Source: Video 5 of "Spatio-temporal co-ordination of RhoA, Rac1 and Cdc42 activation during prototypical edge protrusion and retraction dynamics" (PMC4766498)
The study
The authors plate REF52 rat embryonic fibroblasts on fibronectin in a microfluidic chip, deliver timed pulses of a growth factor (PDGF) or a Rho kinase inhibitor, and image the activity of RhoA, Rac1 or Cdc42 with FRET biosensors together with F-actin.

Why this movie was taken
It is the RhoA recording for the PDGF pulse. One cell expresses the RhoA-2G biosensor and Lifeact-mCherry (F-actin marker); epifluorescence. Left panel: RhoA-2G emission ratio in colour code (range 1 to 1.24; a higher ratio means more active RhoA; no colour bar is visible in the frames seen, but warm colours appear to be high and purple/black low). Right panel: F-actin in inverted contrast (darker means more signal). A red bar marks when PDGF is present; the '+ PDGF' label at the far right is faint when it is off. The general protocol is medium alone, a 30 min PDGF pulse, then washout; exact switch times in this movie are not stated. Clock in hours:minutes, 00:00 to 02:12, about 2 min per frame. Scale bar 10 µm.

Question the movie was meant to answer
How do RhoA activity, F-actin and the cell edge behave before, during and after the PDGF pulse, and where in the cell?

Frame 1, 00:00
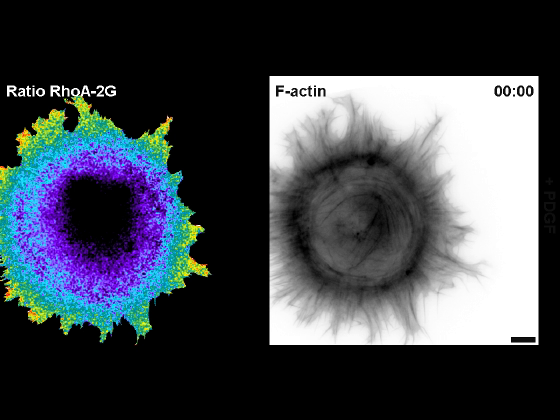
This REF52 fibroblast holds its shape through a balance between actin polymerisation that pushes the edge outward and myosin contraction that pulls it back. RhoA helps set that balance. When GTP-bound, it activates Rho kinase, which raises myosin II activity and bundles actin, and it also activates formins such as mDia, which elongate filaments. RhoA can therefore serve retraction or protrusion, depending on where and when it is active. PDGF receptors typically drive Rac through PI3K, favouring branched, Arp2/3-built lamellipodia, and the pulse asks how RhoA and the edge respond and whether they recover.

PDGF is still absent, so this is the baseline. The cell is spread radially on fibronectin with no clear front or rear. Lifeact shows a dense circumferential actin ring around a central area of curved, arc-like bundles, and from the ring radial bundles run out into tapering, spiky protrusions separated by concave edge, a shape that suggests tension between adhesion sites, although adhesions are not labelled. The RhoA-2G ratio is highest in these protrusions, peaking at some tips, and falls steadily to the bottom of the scale in the centre. RhoA is thus probably most active at the periphery, though cell thickness may exaggerate the gradient in epifluorescence. One frame cannot tell whether the spikes are extending or retracting.

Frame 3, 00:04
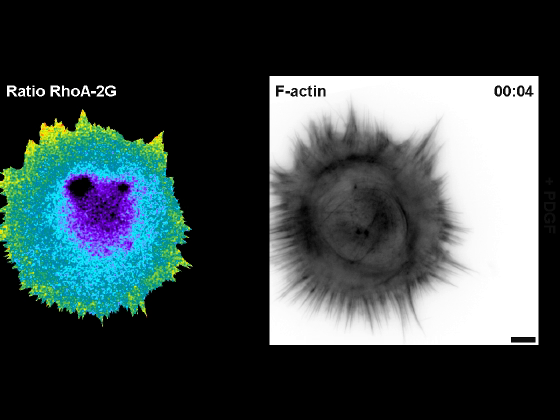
The fibroblast pulls in its margin before PDGF arrives, the label still being off, so its resting edge is not static. The broad, tapering protrusions shorten and narrow, and the outline becomes rounder. Straight, dense actin spikes are left, some reaching past the withdrawn margin, which resemble retraction fibres or bundles held at adhesions. This answers the earlier question: most spikes are withdrawing, not extending.

Meanwhile the RhoA-2G ratio rises through the cell body, mostly within the first two minutes, and the lowest-ratio centre shrinks to two small patches. Several tips lose their peak values, so the gradient flattens, though the edge stays highest. Rising RhoA with retraction fits Rho kinase driving myosin contraction, but a rise this fast and cell-wide could also come from a focus or illumination shift, or from handling at the start.

The circumferential ring becomes fainter and less continuous, so actin is probably being reorganised rather than simply tightened.

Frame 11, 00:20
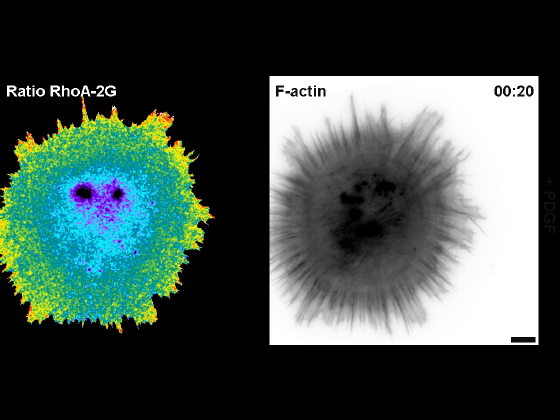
The fibroblast switches from withdrawing its edge to spreading again, still without PDGF, so its baseline is still drifting. Retraction continues to about 00:06-00:10. New spikes and short, sheet-like extensions then appear, and the margin advances most clearly after 00:14. RhoA-2G rises along much of the edge, with its highest values in these growing sectors and at spike tips. At this stage, high RhoA therefore accompanies protrusion as well as retraction, perhaps through formins elongating the radial bundles. The centre's low-ratio zone also shrinks gradually, which makes a single focus jump a less likely explanation for the earlier rise, though slow drift or thinning remains possible.

The circumferential actin ring disappears as dense F-actin fills the centre by 00:10, then breaks into separate clumps by 00:18. This resembles a closing circular dorsal ruffle, but the frames cannot exclude disassembly with new central assembly. Fine radial bundles now dominate the periphery, perhaps using some of the released actin.

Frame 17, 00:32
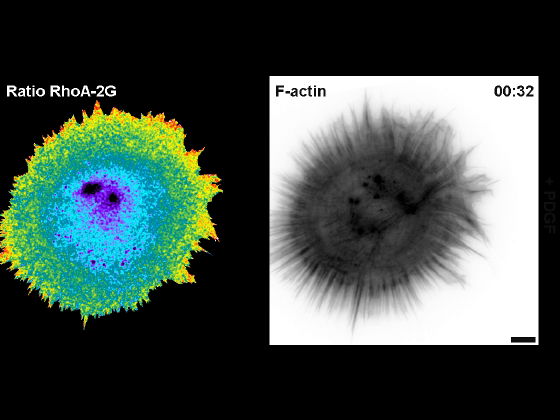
The fibroblast redistributes its edge rather than spreading further, still without PDGF. Its lower and lower-left margin draws in by about 4-5 µm between 00:24 and 00:32, losing the broad corners and leaving short spikes and one long one, while the right side pushes out by about 5 µm into new pointed lobes, clearest by 00:30-00:32. RhoA-2G stays highest at the upper and right edges and in a lobe growing at the lower right, whereas much of the withdrawing margin reads lower. Here high RhoA follows protrusion more than retraction, although spike tips read high on both sides, and ratios there are noisy where the cell is thin. The low-ratio centre has stopped shrinking and widens slightly, which argues against a steady one-way drift.

The central actin clumps shrink to small dots by about 00:26-00:28 as faint concentric arcs appear inside the radial bundles. Myosin probably tensions this arc-and-spoke network, though it is unlabelled. By 00:32 a dense actin focus joins bundles fanning into the right-hand lobes, perhaps a new contractile node or a dorsal fold.

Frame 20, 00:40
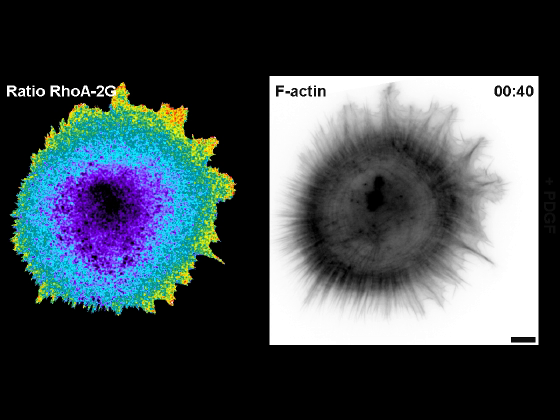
The fibroblast rebuilds its circumferential actin ring while RhoA activity appears to fall across most of the cell, still before PDGF. The ring thickens first on the left and runs round most of the cell by 00:40, at the base of the radial bundles and around fine concentric arcs. The right-hand actin focus is lost as the ring forms there, so it was transient, and the central clumps gather into one elongated mass.

The low-ratio RhoA-2G centre spreads steadily outward, and the left margin withdraws and loses its highest values. High ratios persist mainly in upper and right-hand lobes, which broaden into short sheets by 00:40, again linking RhoA to protrusion.

This state resembles 00:00: the body ratio rose as the ring faded and falls as it returns. Spontaneous cycling of actin and RhoA could explain this, perhaps with recurrent dorsal ruffling. A thickening cell body could also lower the apparent ratio, although the cell's footprint hardly changes.

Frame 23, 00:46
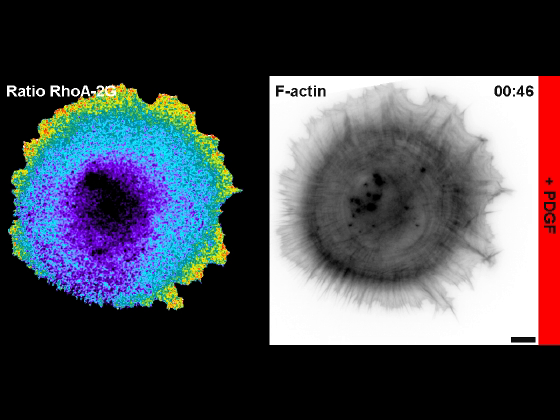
The fibroblast turns its spiky margin into broader sheets. Much of this precedes PDGF, which is first marked at 00:46: from 00:42 the upper and upper-left edges fill in between the radial bundles, and the gaps between the right-hand lobes partly close, probably through branched, Rac-driven actin assembly. The pulse therefore meets a cell already spreading. Between 00:44 and 00:46, however, thin sheets also appear along the lower-right and left margins, where only spikes stood before. This could be the first PDGF response or more of the spontaneous spreading; one frame cannot separate them.

RhoA-2G rises in a narrow band along the upper-left edge as it fills in, while the lower-left margin between the new sheets is still spiky and withdrawn, having lost its high values by 00:44. High RhoA again follows protrusion. The body ratio falls to 00:44, so activity looks increasingly confined to the edge, although the growing thickness contrast between body and thin sheets could add to this.

The actin ring loosens into separate concentric arcs, staying densest at the lower left, and the central mass splits into clumps. Since body RhoA falls while the ring thins, the inverse link between them suggested at 00:40 looks weaker.

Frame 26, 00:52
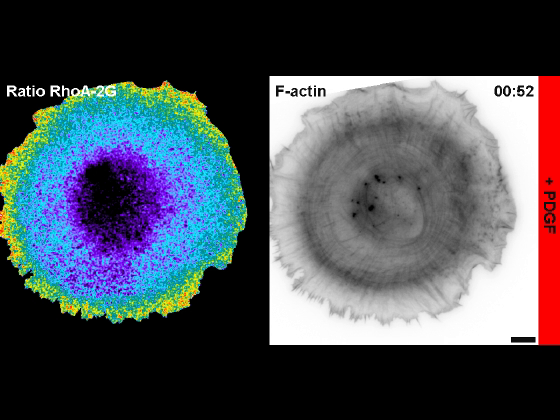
The fibroblast now spreads around nearly its whole circumference, consistent with PDGF switching on Rac-driven lamellipodia. The strongest evidence is the lower-left margin: it was withdrawing before the pulse, but from 00:46 its spikes are replaced by a continuous sheet that advances at roughly 1 µm per minute. The gaps between right-hand lobes fill, leaving a smoother, sheet-like edge. Since spreading had already begun elsewhere, PDGF probably extended and synchronised it rather than starting it from rest.

The first spreading does not come with a cell-wide RhoA rise: the average RhoA-2G ratio is near its lowest at 00:48, then starts to climb. By 00:52 RhoA-2G forms an almost continuous rim. At the lower left, the ratio climbs stepwise as the edge advances, so RhoA rises with protrusion there, although new thin lamella could inflate the ratio. The right edge advances with only moderate values, so peak RhoA is not needed everywhere. The low-ratio centre persists.

The circumferential actin band pales and moves outward with the spreading cell, and is least distinct at about 00:48. The total Lifeact signal stays nearly constant as the cell's footprint grows by about 16%, so much of this paling is probably the same actin spread over a larger area, besides any loosening of contractile bundles. Dense actin flecks at the right edge at 00:50, then scattered puncta behind it, may be ruffles folding back. The central clumps shrink further.

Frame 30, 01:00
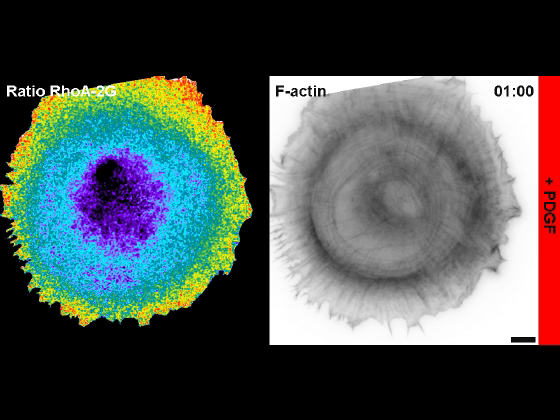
The fibroblast moves from PDGF-stimulated spreading towards a mixed state, with RhoA rising widely while part of the edge starts to withdraw. The upper margin advances and fills its notches until 00:58, partly beyond the imaged field. The left and lower-left margin stalls, then the left draws in slightly from about 00:58, leaving spikes that resemble retraction fibres.

The high RhoA-2G rim broadens inward, fastest after 00:56 and most strongly at the upper right. The previously moderate right edge rises by 01:00, and the low-ratio centre shrinks. The exception is the left and lower-left rim, where the ratio peaks at about 00:56 and falls as that margin stalls and withdraws. RhoA thus again rises with sustained spreading rather than with retraction, although it remains fairly high where the edge draws in. Formins at the advancing edge could explain this, but loss of thin lamella on the left would also lower the ratio.

Dense, short-lived actin folds at the right edge, and one behind it at 00:58, are probably ruffles, consistent with Rac activity. The central clumps disappear by about 00:56-00:58 as the circumferential band re-forms, sharply at the lower left and around most of the cell by 01:00. The loosening at 00:48-00:52 was therefore temporary, and ring recovery alongside rising body RhoA breaks the inverse link suggested at 00:40.

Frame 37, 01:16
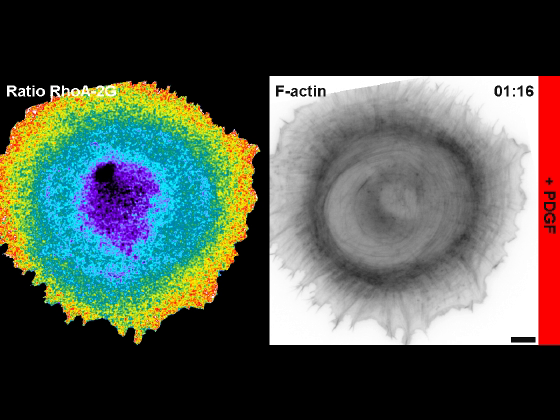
The PDGF-exposed fibroblast spreads a little further while its actin ring thickens and tightens inside, so protrusion and probable contraction run together in separate zones. The left margin reverses its brief withdrawal: membrane fills between the spikes from 01:02 and passes beyond the imaged field by about 01:12. The lower and right edges also advance slightly, while the upper margin draws in slightly and becomes spikier by 01:12.

High RhoA-2G becomes a broad rim around nearly the whole cell, deepening most on the left and, after 01:06, on the right; the low-ratio centre shrinks. This could reflect RhoA driving formins at the edge and Rho kinase behind it. Thinning of the spreading lamella could still add to the ratio, but the visible footprint grows by only about 4%, so it is a weaker explanation here than in the first minutes of the pulse.

Dense actin patches behind the right edge at 01:02 give way to a continuous band there by about 01:04-01:06, probably through rearward flow. By 01:16 the ring stands out all round and encloses a slightly smaller area of tightly packed arcs. PDGF thus has not lastingly dismantled this probably myosin-rich array, strengthening the 01:00 reading.

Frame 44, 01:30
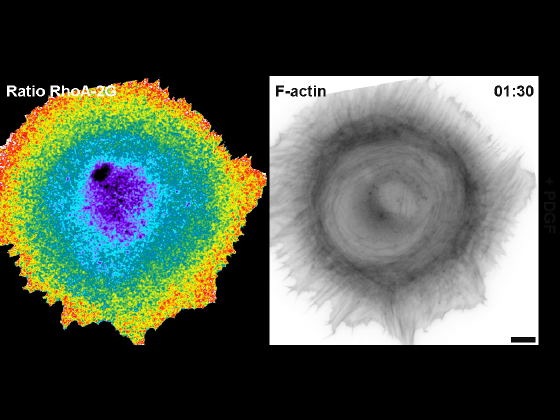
The fibroblast shifts from general spreading to local withdrawal while PDGF is still present, so its response is changing before washout. The smooth upper-right shoulder draws in by about 3 µm, mostly by 01:22, leaving spikes, and the lower-right edge later becomes concave. The right-hand lobe between them narrows and pushes out to a point by 01:30. Receptor downregulation or rising contractility could tip this balance, but withdrawal here resembles the baseline cycling. A dense actin fold at the right edge at 01:24 is gone by 01:26, so brief ruffling persists.

RhoA-2G changes little at the very edge but keeps rising behind it: the high-ratio rim broadens slowly inward and the low-ratio centre shrinks, although the cell is no longer spreading. High ratios mark both the withdrawing shoulder and the growing lobe, so RhoA activity alone does not predict edge direction.

The actin ring stays dense but becomes more angular, with corners where radial bundles converge towards the right and bottom projections, and it begins to blur only at about 01:30. This suggests it is tensioned against adhesions, though these are unlabelled. PDGF is marked off only at 01:30, too late to explain these changes; the marked pulse lasted about 44 minutes, not 30.

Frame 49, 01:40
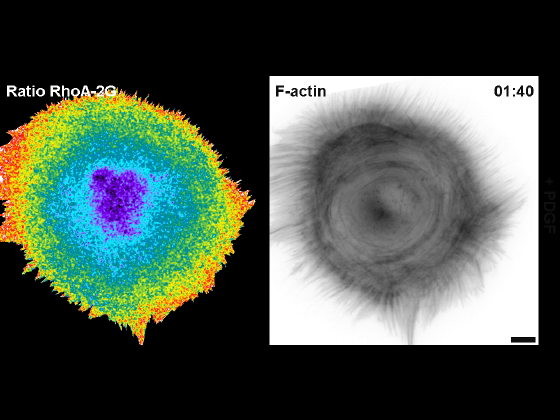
After PDGF washout the fibroblast withdraws around most of its circumference, consistent with Rac-driven protrusion fading and existing contractility taking over. Retraction had begun locally before washout, so PDGF loss probably widened it rather than triggered it. The lower-left sheets collapse by about 01:38, and the upper and right margins draw back, leaving dense fringes of spikes that resemble retraction fibres. The right-hand lobe narrows first, and its tip clearly pulls in only after 01:36. The bottom projection persists as a thin spike, probably held by adhesion.

Withdrawal does not come with a cell-wide rise in RhoA-2G: the high rim thins at the upper right and lower left, while the left edge and right-hand lobe stay high. Loss of thin lamella could contribute to this. The low-ratio centre changes little, though its lowest patch fades.

The actin ring spreads into a broad, dense zone with clearer inner arcs. By 01:38-01:40, a dense focus forms where bundles fan into the right-hand lobe, as at 00:32, suggesting a recurring contractile node.

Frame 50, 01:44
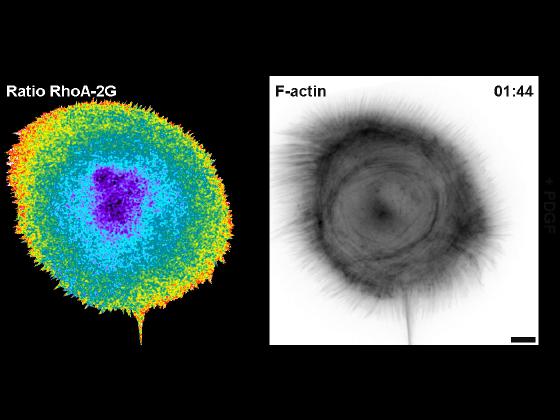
The fibroblast extends its post-washout withdrawal to the regions that had held out, and becomes almost round. Its footprint shrinks by about a tenth in the four minutes since 01:40, the fastest loss so far. The left sheets pull back from beyond the imaged field, and the right-hand lobe collapses into a blunt shoulder. The bottom projection thins to a long thread, as expected of a retraction fibre still held at its tip. Fine actin spikes surround the cell, and on the left they reach well past the withdrawn body.

RhoA-2G falls around the whole rim and moderately in the body, most at the lower left. The left high-ratio band narrows, staying strongest at the upper left, and the right-hand lobe loses most of its peak values. The PDGF-associated rise is therefore reversing during retraction, with no matching RhoA surge. Basal RhoA–Rho kinase activity may suffice once Rac-driven protrusion fades, although losing thin lamella would also lower the rim ratio.

The actin ring grows denser and sharper along the left and upper left, just behind the retreating margin, consistent with contraction gathering bundles there, since the total Lifeact signal does not rise. The right-hand focus persists in a more compact form even as its lobe disappears, which fits a contractile node better than a protrusive structure.

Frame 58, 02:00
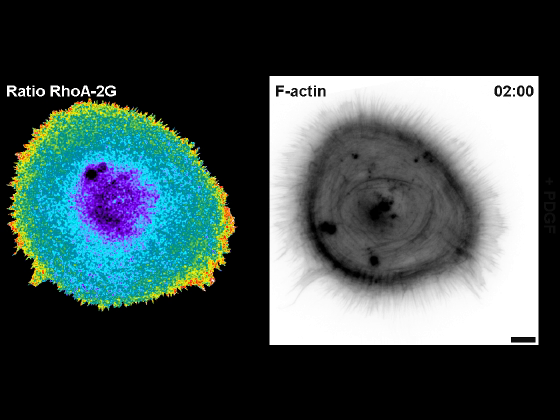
The fibroblast ends its post-washout withdrawal and spreads briefly without PDGF. The left margin still draws in at 01:46, and the bottom thread is lost by 01:50. From about 01:48, thin, ragged sheets spread between the spikes around most of the edge, widest at about 01:54, before collapsing to spikes and two small corner projections by 02:00. Washout therefore does not abolish protrusion. The edge probably returns to baseline-like cycling, driven by residual Rac activity.

RhoA-2G stays high in a narrow rim. Rim values rise as the new sheets spread to 01:54 and fall again as they collapse, and at 01:58 they are high in the corner projections. The broad left band is lost by 01:50 while the low-ratio centre expands, then changes little. RhoA activity is thus again more edge-confined, although body thickening could contribute.

The right-hand actin focus disperses. The ring is sharpest at the end of withdrawal, at about 01:46-01:48, softens while the sheets spread, and sharpens again at the lower left by 02:00, suggesting renewed tension as the edge draws in. Dense actin clumps, absent since about 00:58, return: a dot at 01:46 grows into a clear clump by 01:48, others follow, and a central cluster forms by 01:58. One at the lower left, large at 01:52, is almost gone at 01:54, when another lower one looks like a small open ring; dorsal ruffles or endocytic actin are possible. Because they form while the ring persists, such clumps need not come from ring closure or breakdown, as considered at 00:20.

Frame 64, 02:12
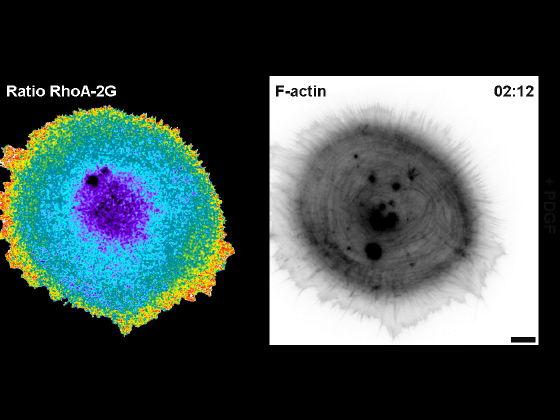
The fibroblast starts another round of spreading without PDGF, supporting the return to baseline-like cycling suggested at 02:00. The lower-left corner projection is lost by 02:02, then thin sheets widen along the lower and lower-right edges and, from about 02:04, on the left, passing beyond the imaged field by 02:08. The upper edge draws back slightly, and by 02:12 the left sheet shows notches.

RhoA-2G rises in the advancing left, lower-left and lower-right rims, while the low-ratio centre hardly changes. High RhoA again accompanies local protrusion, although thin new sheets could inflate the ratio. The rim stays narrower than late in the pulse, so the broad response has probably largely reversed.

The dense lower-left actin band fades, mostly after 02:06, into a broader zone of fine concentric arcs, suggesting bundles loosen as the edge advances. An upper-left actin clump forms by 02:04 and disperses by 02:10, whereas central and lower ones persist. This rapid turnover fits dorsal ruffling or macropinocytosis, and no matching RhoA-2G change is evident.

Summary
This fibroblast sets its edge by balancing actin-driven protrusion against contraction, with RhoA able to support both through formins and Rho kinase. Its resting state was not steady. Before PDGF it withdrew (00:00 to about 00:08), respread (to 00:20), then withdrew on one side while extending lobes on the other. The circumferential actin ring vanished by 00:10 and re-formed by 00:40. Sheets were already forming at 00:42. During PDGF (marked from 00:46, off at 01:30) spreading extended around most of the cell, whose footprint was about 28% larger by 01:12 than at 00:44. The high-ratio RhoA-2G rim became continuous and later broadened inward. The ring, already loosening before the pulse, was least distinct at about 00:48, recovered around most of the cell by 01:00 and was dense by 01:16. The total Lifeact signal changed little throughout, so actin was redistributed rather than clearly gained or lost. Local withdrawal at the upper right was under way by 01:18, before washout. Afterwards the edge collapsed into spikes and the cell became nearly round by 01:44. The rim narrowed, the ring sharpened, and thin sheets returned from about 01:48 and again from 02:02.

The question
The movie answers this partly. Before PDGF (00:00–00:44), RhoA activity is highest at the edge and fluctuates with spontaneous withdrawal and spreading. During PDGF, the edge advances most convincingly at the lower left (00:46–00:52). The RhoA-2G rise is slower: half the spreading is done by about 00:50, but half the ratio rise only by about 00:58, and RhoA keeps rising in the body until about 01:34, after spreading has stopped. After washout, most margins retract (01:30–01:44); RhoA falls clearly only after 01:40, without a surge, and limited spreading then returns. High RhoA accompanies both protrusion and retraction, but rim values more often rise where the edge advances and fall where it withdraws. This fits reports that RhoA acts through formins at the front as well as through Rho kinase (PMC7380942).

A companion F-actin recording also shows a cell spreading by about a quarter during PDGF, which supports an effect on the edge. Edge RhoA is less specific: in another RhoA-2G cell it also rises as the cell spreads in Rho kinase inhibitor. One drifting cell without a mock pulse cannot establish causality, thickness may affect the ratio (though the rise after spreading stops argues against thinning alone), and parts of the edge leave the field.

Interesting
First, the actin ring disappears and re-forms without PDGF (00:04–00:40) while body RhoA rises and falls, suggesting a self-organised cycle. Another RhoA-2G cell also shows a transient rise in body ratio before any drug, as central actin clumps appear. Circular dorsal ruffles can form without PDGF in other fibroblasts (PMC5481797), so a closing ruffle is possible. The change is clear; periodicity is uncertain from one cycle. Long unstimulated recordings with labelled myosin II, confocal sections, and Rho kinase inhibition would test it.

Second, a dense actin focus appears where bundles fan into the right-hand lobes at 00:32 and again at 01:38–01:44, outlasting the lobe the second time. It could be a recurrent contractile node; I am moderately sure of the recurrence but not of its nature. Labelled myosin and paxillin, traction-force mapping and laser cutting could distinguish it from a fold.

Third, dense central actin clumps are present before PDGF, disappear within about 12 minutes of its onset (by 00:58), and return only from 01:46, about 16 minutes after washout, with no obvious RhoA change at the clumps. The companion F-actin recording shows a similar loss and return, but in another cell clumps vanish before PDGF, so suppression by PDGF is plausible, not shown. They may be macropinocytic or dorsal structures, or actin aggregates. Repeated PDGF and mock pulses, fluorescent dextran uptake, confocal sections and Arp2/3 inhibition would test this.

